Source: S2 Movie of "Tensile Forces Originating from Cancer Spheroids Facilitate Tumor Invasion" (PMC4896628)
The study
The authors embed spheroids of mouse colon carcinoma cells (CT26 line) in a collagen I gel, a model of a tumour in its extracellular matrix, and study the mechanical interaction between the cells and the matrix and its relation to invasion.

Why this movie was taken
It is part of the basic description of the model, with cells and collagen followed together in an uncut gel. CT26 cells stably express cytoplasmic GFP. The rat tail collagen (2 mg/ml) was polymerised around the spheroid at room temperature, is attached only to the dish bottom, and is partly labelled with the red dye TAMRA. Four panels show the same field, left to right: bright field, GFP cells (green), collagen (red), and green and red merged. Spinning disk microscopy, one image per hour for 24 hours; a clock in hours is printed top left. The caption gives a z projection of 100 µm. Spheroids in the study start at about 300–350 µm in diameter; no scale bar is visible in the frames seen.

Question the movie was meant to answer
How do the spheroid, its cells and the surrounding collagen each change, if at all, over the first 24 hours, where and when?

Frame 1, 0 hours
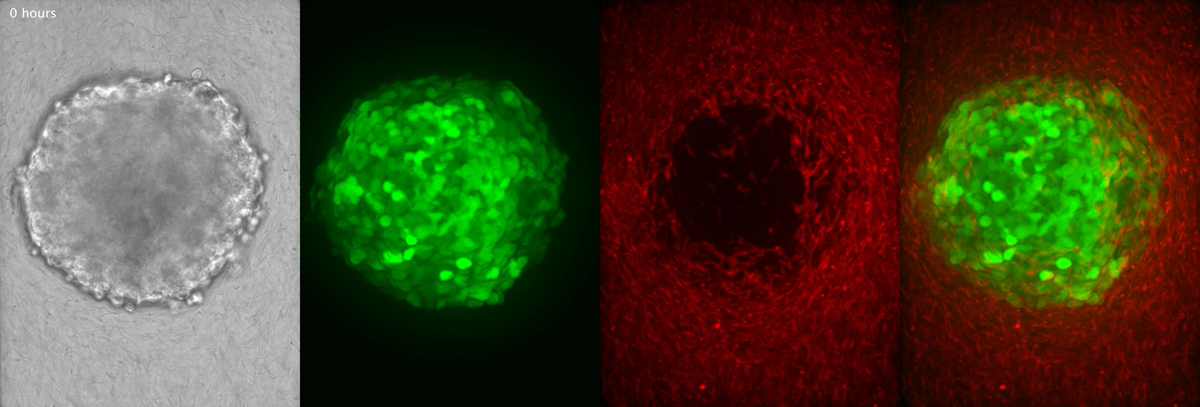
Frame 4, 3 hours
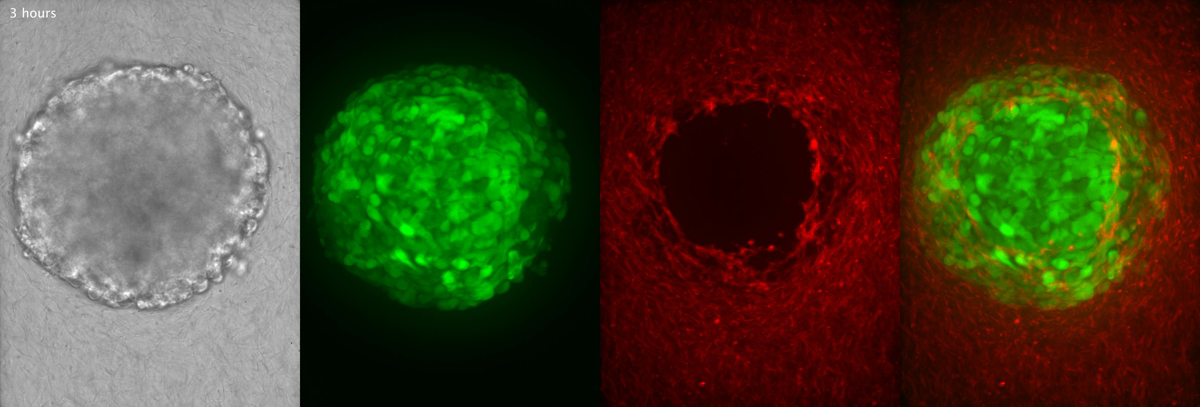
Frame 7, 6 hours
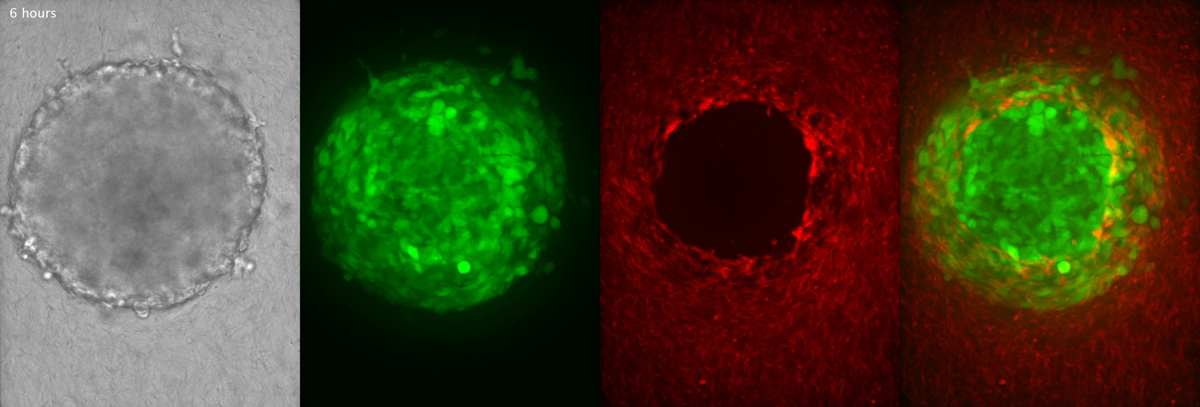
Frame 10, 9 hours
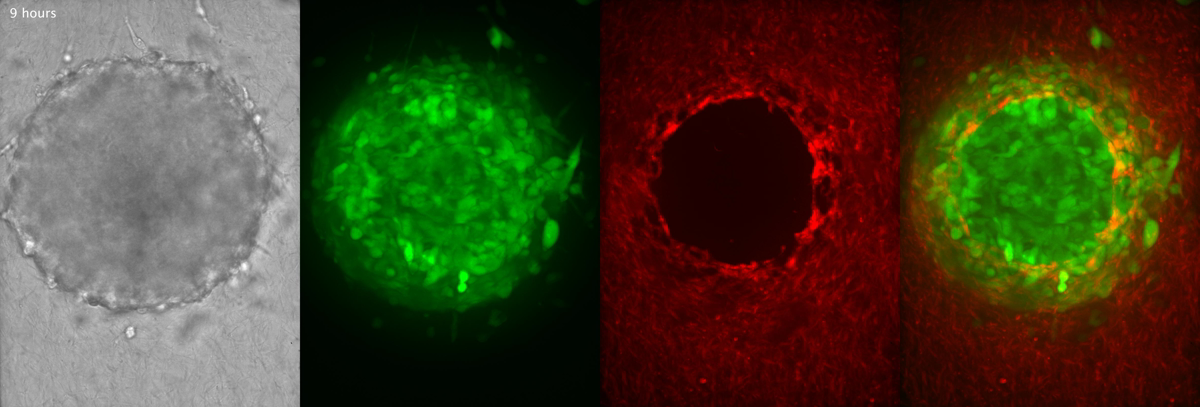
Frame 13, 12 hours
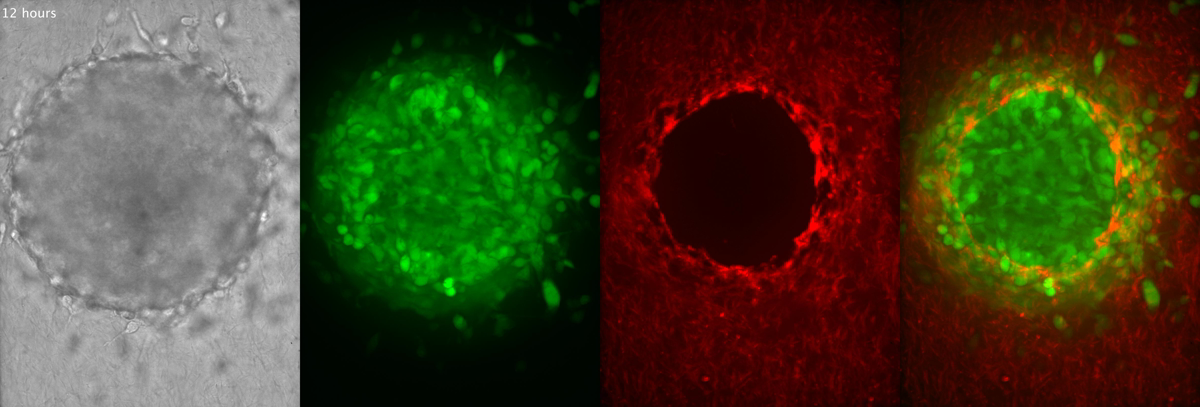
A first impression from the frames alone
Gel is drawn inward while the spheroid enlarges, beginning before any cell escapes. Seen and measured in the notes: distant fibres move inward by about 0.7% of the starting diameter at 3 hours, 2% at 6 and 7% at 24, while the outline widens by about 9%. The first separate cell appears at 5 hours. Inference: surface cells can reel in collagen without compacting the spheroid, so matrix contraction and tissue expansion are uncoupled. Established: surface tension and fluid flow can also draw collagen inward around glioblastoma spheroids (PMC11069407), so adhesion-based pulling is not the only candidate. The background does not predict that the two move in opposite directions.

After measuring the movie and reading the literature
Collagen pulled inward while tumour spheroid grows
Collagen around one growing ball of mouse colon cancer cells is drawn towards it from the first hours, before cells are clearly seen outside, as the source paper already reports and plots for this same movie.

What cannot be tested comes first: this movie has no inhibitor, dead-spheroid or cell-free control and no volume, so cause and true growth are inferred. Everything measured concerns one spheroid, plus a second in S3.

The collagen does move inward while the outline widens. After removing a shared drift, 273 of 292 collagen patches moved inward at 1 h, 292 of 292 at 3 h and 213 of the 213 still tracked at 24 h. Without the correction it was 261 of 292 at 3 h and 291 of 291 at 6 h, so drift matters early but cannot explain the result. The inward motion was 2.2 px at 3 h, 5.8 at 6 h and 22.5 at 24 h: 0.9, 2.4 and 9.4% of the starting diameter. Known imposed shifts were recovered. The bright-field radius rose about 12%. The first clearly separate cell is at 5 h, with a faint candidate at 4 h. The reader's numbers are a little low; the observation stands.

In S3, 97% of 88 beads moved inward at 6 h and 99% of 86 at 24 h, while the spheroid widened from 210 to 254 px. But at 3 h the motion was only 0.07 px, with 58% of beads inward, and a separate cell is visible at 6 h. So inward motion with growth repeats in 1 of 1; its start before escape is not resolved there.

The paper reports all this. Its kymograph of this very movie shows 'two antagonizing movements'; its averages put contraction before invasion in 19 spheroids; it argues that surface and first inner cells must start it. What is left is small: cells are visible outside by 5 h, not about 9 h.

Active pulling by outer cells together with growth is the likeliest cause, about 75%. Fibres recoil beside a spheroid at 48 h and not in spheroid-free gel, and in HT1080 spheroids early inward motion largely depends on myosin II, ROCK and beta1 integrin. None of this tests CT26 in the first hours, where surface tension and fluid flow, proposed for glioblastoma spheroids, remain open. 'Uncoupled' is wider than the data: pushing and pulling meet in one compression zone. The finding is real, ordinary for this system and already a main message of the source paper.

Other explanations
1. Surface tension with poroelastic flow, early hours (about 10-15% as main cause). For: around glioblastoma spheroids the far gel moves inward whether the spheroid contracts or expands, before migration (PMC11069407). Against: myosin and integrin dependence in HT1080. Not separable here.
2. Stage drift (excluded as the cause). Drift up to about 2 px is present and uniform; raw tracks are inward in all 291 patches at 6 h.
3. Gel settling or warming (about 5%, first hour or two only). For: 1-2 h motion is small and 19 and 9 patches go outward; S3 is near zero at 3 h. Against: motion continues to 24 h.
4. Collagen loss by digestion with viscous flow (about 5%). The paper raises it; recoil at 48 h shows tension but does not rule out a contribution.
5. Escaped cells start the pulling (unlikely in this movie: motion at 3 h precedes the first visible cell; S3 cannot tell).
6. Flattening instead of growth explains the wider outline (about 10% as a contributor). Fig 1C diameters rise, no heights.

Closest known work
Nearest: PMC4896628 (source, opened): same movie, same opposite movements, same order. Left over: only the earlier visible escape (5 h, not about 9 h), in one spheroid and by eye.
PMC11069407 (opened, passages): glioblastoma; gel moves in while spheroid expands, before migration; differs in cell type, a drug-induced expansion over a shorter time, and a surface-tension and poroelastic explanation.
PMC4791242 (opened, passages): HT1080 contract collagen before invasion, dependent on myosin II/ROCK and beta1 integrin; opposite growth not discussed in passages read.
PMC7192581 (opened, passages): inward fields around several spheroids, never outward, despite possible growth; cites the source for CT26.

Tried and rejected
Whole-strip phase correlation locked on to fixed pattern or jumped. Red-hole area was unstable. GFP-threshold diameter (240 to 292 px) includes escaped cells. Bright-field tracks after 12 h are too few: at 18-24 h their fit falls to 6.1, 6.6 and 0.8 px from 27, 11 and 8 patches, against the red channel, and were discarded.
Measurements against the reading: S3 beads 0.07 px inward at 3 h, 58% of 88, although the authors' S4 map labelled 0 h, apparently the same preparation, already shows inward arrows near the spheroid; S3 inward motion also eases from 16.8 px at 48 h (61 beads) to 14.8 at 72 h (50 beads). S3 debris moves by several px late, so it is not a fixed reference. S7 cut line retreats from 251 to 288 px by 6 h, then approaches to 232 at 72 h; hand-drawn line, no test of this claim. S3 diameter after 24 h includes invading cells. Near and far motion are equal at 24 h.

